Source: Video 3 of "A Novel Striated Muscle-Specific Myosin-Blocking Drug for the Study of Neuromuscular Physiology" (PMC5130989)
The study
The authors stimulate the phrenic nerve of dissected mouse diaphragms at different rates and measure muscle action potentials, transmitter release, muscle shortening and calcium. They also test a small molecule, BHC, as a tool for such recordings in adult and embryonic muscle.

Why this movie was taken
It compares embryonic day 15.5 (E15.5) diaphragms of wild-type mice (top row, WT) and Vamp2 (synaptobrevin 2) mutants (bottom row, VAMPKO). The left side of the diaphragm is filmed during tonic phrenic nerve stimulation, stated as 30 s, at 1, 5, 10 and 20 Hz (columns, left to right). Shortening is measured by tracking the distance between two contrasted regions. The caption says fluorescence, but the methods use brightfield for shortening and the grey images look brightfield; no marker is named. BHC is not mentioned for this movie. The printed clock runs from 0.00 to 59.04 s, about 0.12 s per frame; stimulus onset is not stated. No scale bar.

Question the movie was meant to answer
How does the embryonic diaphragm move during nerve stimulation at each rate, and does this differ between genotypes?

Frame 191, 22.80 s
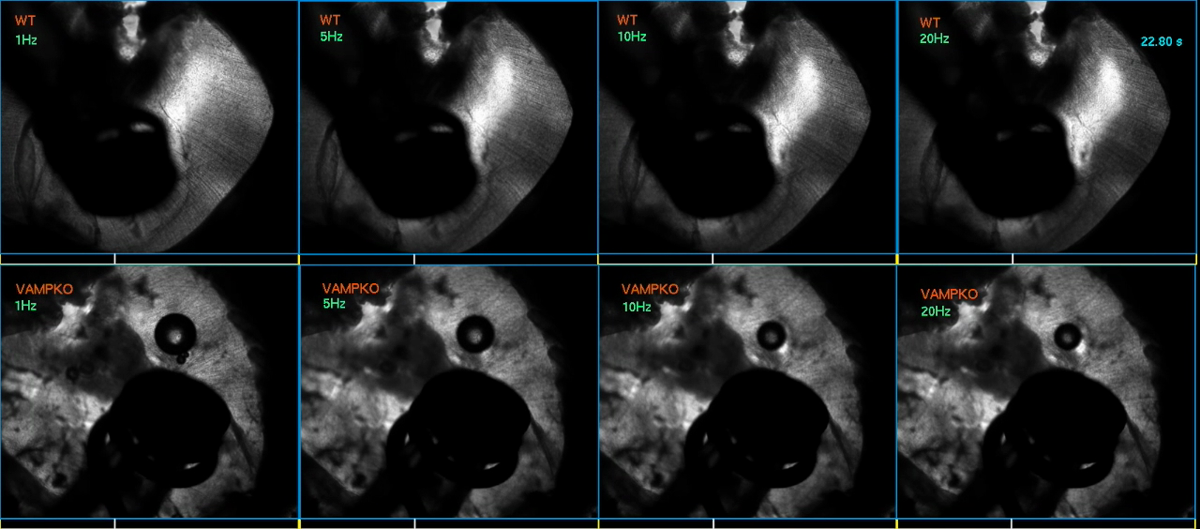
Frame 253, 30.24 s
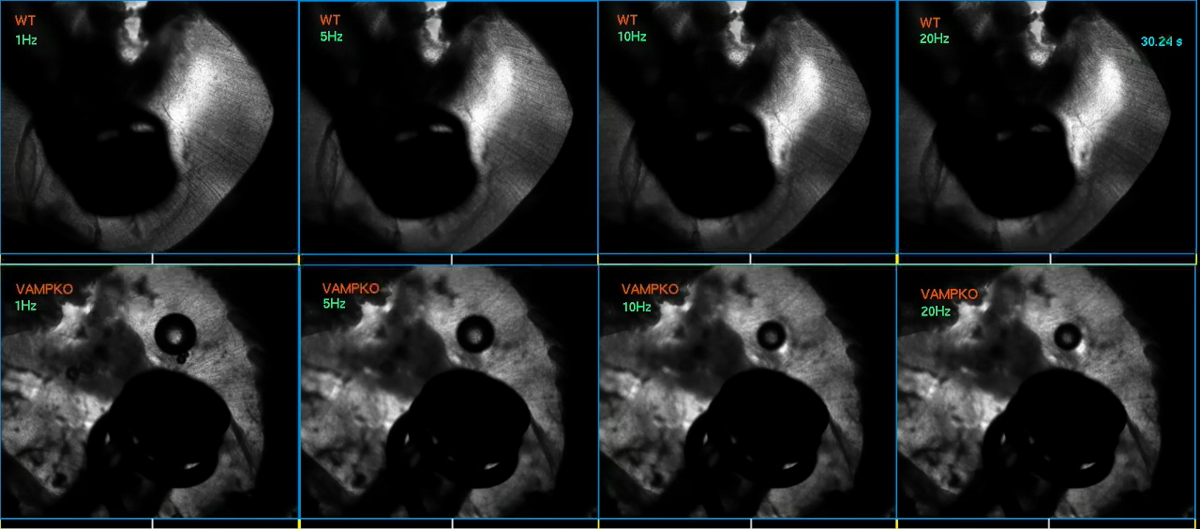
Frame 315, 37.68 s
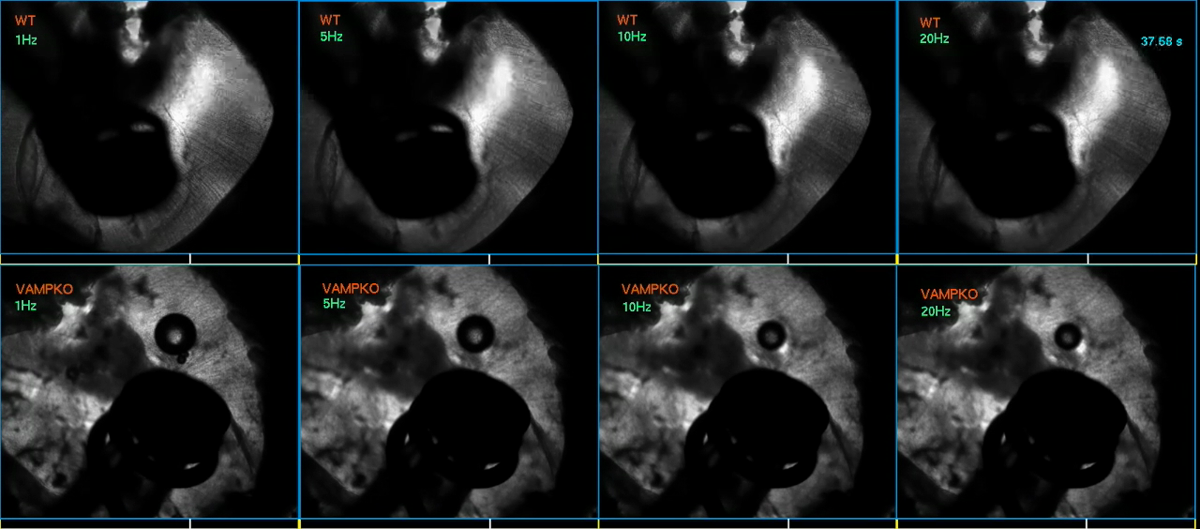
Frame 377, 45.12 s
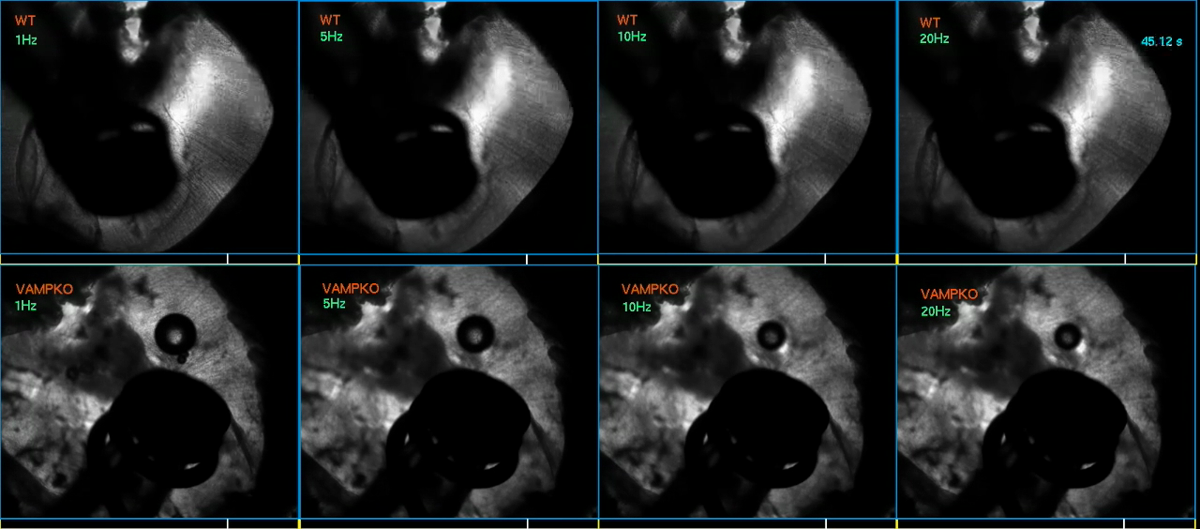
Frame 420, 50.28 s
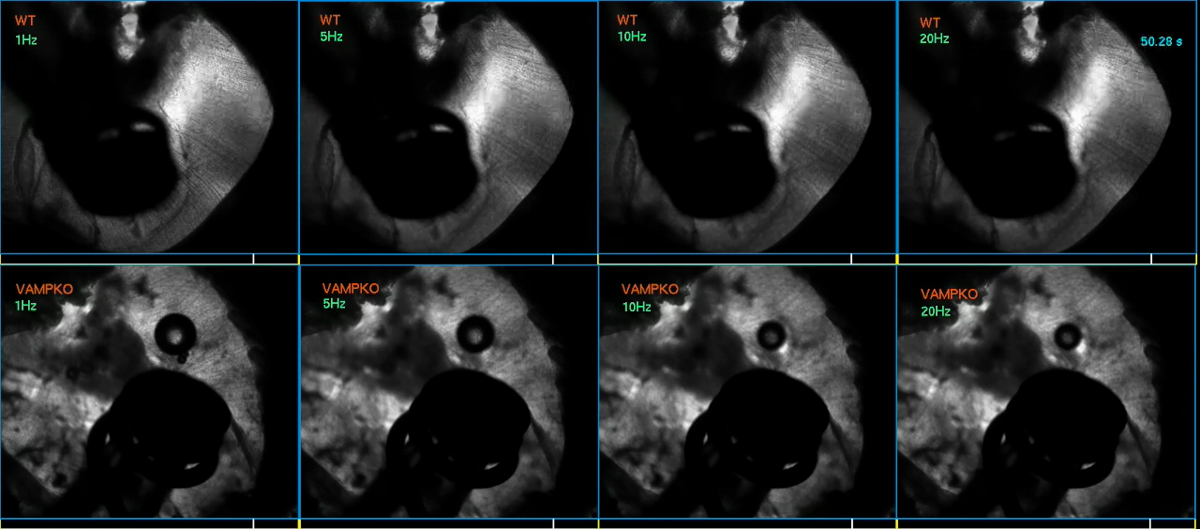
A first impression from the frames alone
Failed mutant transmission returns in bouts during continued stimulation. Frames, from my notes: after falling silent, the 20 Hz strip twitches at about 23.6, 25.5 and 32.2 s, stays contracted from 34.4 to 36.4 s, and contracts again at about 41 to 42 and 42.5 to 43.8 s. Isolated contractions occur at the other rates. They stop at about 45 s, when the train should end. Established: random quantal failure at many independent junctions should give graded, noisy output. Inference: a bout lasting 2 s (about 40 nominal impulses) suggests many fibres switching together, as if one axon or branch regains conduction, or terminal calcium crosses a threshold. A steady refill of vesicles would not obviously give all-or-little bouts.

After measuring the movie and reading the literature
Failing embryonic diaphragm re-contracts in bouts during stimulation
In one embryonic mouse diaphragm lacking Vamp2, a patch of muscle that had stopped answering nerve stimulation started again in brief twitches and a two-second bout before the train ended, and two normal embryonic preparations showed similar regional returns late in fast trains.

What cannot be tested comes first. There is no nerve block, no unstimulated mutant train and no multi-fibre or nerve recording, so the cause is open, and only one mutant preparation is visible.

The observation holds. In the mutant at 20 Hz the strip contracts at train onset, falls to baseline by about 20 s, and returns six times: twitches at 21.5, 23.6, 25.6 and 32.3 s, a bout at 34.4-36.4 s, and a weak plateau at 40.9-44.3 s. Twitches and bout move 0.28-0.50 px, against 0.015 +/- 0.008 px outside the train, with distant tissue nearly still. The plateau is only 0.11-0.16 px and less secure. Returns occur in 4 of 4 mutant trains.

The returns look evoked. Spontaneous twitches exist but sit at the rim, also outside the train. At 1 Hz, 13 of 29 pulses gave a scored response, and all 13 fit one 1.02 s period; 0 of 2000 interval-jittered sets did as well. Locking at the faster rates cannot be tested at this frame rate.

Two parts of the reader's account fail. The bouts are graded, not all-or-little. And similar returns occur with normal Vamp2. In Video 4, at least three late rebounds appear in 9 of 13 sectors at 10 Hz and 9 of 13 at 20 Hz, and in 0 of 13 at 5 Hz. At 20 Hz, correlation between bins falls from 0.90 for neighbours to 0.20 at 50 degrees, whereas early in the train it is at least 0.97. The WT panel of the main movie also rebounds regionally near 36 and 38.5-40 s.

Some results go the other way. A stricter first count in Video 4 found no sector with three rebounds, probably because its threshold was inflated by the train onset; the second count was chosen afterwards. Sectors correlate at shifted times (0.3-0.7), so they may be delayed copies rather than independent. Interval lengthening was weak in two sectors in the first analysis. Video 4 brightness also includes motion.

Shared switching is therefore fairly supported in normal embryonic muscle, and only inferred in the mutant, where displacement is mechanically coupled. Intermittent nerve-branch conduction would explain regions, but subthreshold potentials at failed 1 Hz pulses in Fig 7C favour weak release from an invaded terminal.

The paper already reports intermittent failure in Fig 7C and cites flashing in Video 4. A fly study attributes intermittent failure at 15 Hz to axons (PMC4571101). What remains new is the mutant's return at 20 Hz and the regional timing: a new case of a known kind.

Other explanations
1. Terminal-level failure with release near threshold. For: Fig 7C subthreshold potentials; 1 Hz successes often every second pulse (gap of two pulses in 7 of 12 intervals), as if terminals need time to recover. Against: independent terminals should not give sector-wide swings in Video 4, though shared calcium or depletion cycles could. About 42%.
2. Electrical coupling between embryonic fibres spreading few successes to neighbours. For: coupling of immature muscle is established in general; Video 4 spontaneous flashes occupy narrow bands. Not tested. About 12%.
3. Spontaneous activity. For: present in this preparation at the rim. Against: different place, also outside trains, and interval-jittered sets never matched the 1 Hz locking (0 of 2000). About 3%.
4. Drift, focus or codec. Against: local, distant tissue still, 3 of 6 returns off keyframes (the main bout also starts off one). About 1%; the 41-44 s plateau is the least secure.
5. Stimulator or suction electrode losing pulses. For: the stimulus is not shown. Against: sectors in Video 4 change at different times. Losing only some axons at the electrode remains possible. About 7%.
For the Video 4 sectors only, motion of contracting bright fibres adds to the brightness changes (no BHC), and sampling aliasing was judged unlikely because intervals differ between sectors and lengthen.

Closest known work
PMC5130989 (source, opened), nearest: same preparation; intermittent failure with later success in single fibres, and flashing in embryonic Video 4. New here: mutant bouts after silence at 20 Hz, and sector-wise timing.
PMC4571101 (opened): Drosophila larvae over-expressing Dube3a; stimulation at 15 Hz intermittently fails while 1 Hz succeeds, attributed by the authors to axons. Same kind of intermittent failure; different organism, no regional comparison.
PMC4092145 (opened): VAMP1 predominates at adult diaphragm junctions and both VAMPs are reported in juvenile terminals, a possible source of remaining release. No train imaging.
PMC6262085 (abstract opening only): simulation of intermittent axonal block. Analogue only.

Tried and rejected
- Drift, codec jumps and panel-wide jitter: present, do not explain the main events.
- Spontaneous activity: real, elsewhere.
- KO 1 Hz events against the WT panel's own period (0.92 s): failed, R = 0.18; the KO panel has its own 1.02 s period.
- All-or-little bouts: rejected.
- SVD for independent groups in the mutant: at 20 Hz one component holds 66%, at 1, 5 and 10 Hz 30-41%; inconclusive because of mechanical coupling.
- A first rebound count in Video 4 found 0 of 13 sectors at 10 Hz and 0 of 13 (at least 3) at 20 Hz. I think its noise window included residue of the train onset, which set the threshold too high. The second count (fixed 3% prominence) was chosen after seeing this; the same detector gives 0 of 13 at 5 Hz.
- Interval lengthening was weak in two hand-picked sectors when all peaks were used (rho 0.41 and 0.45).
- Best-lag correlation between sectors is 0.3-0.7 at shifts up to 2 s, so sectors may partly be delayed copies rather than independent.
- Mutant-specific effect: rejected by the two Vamp2-normal preparations.

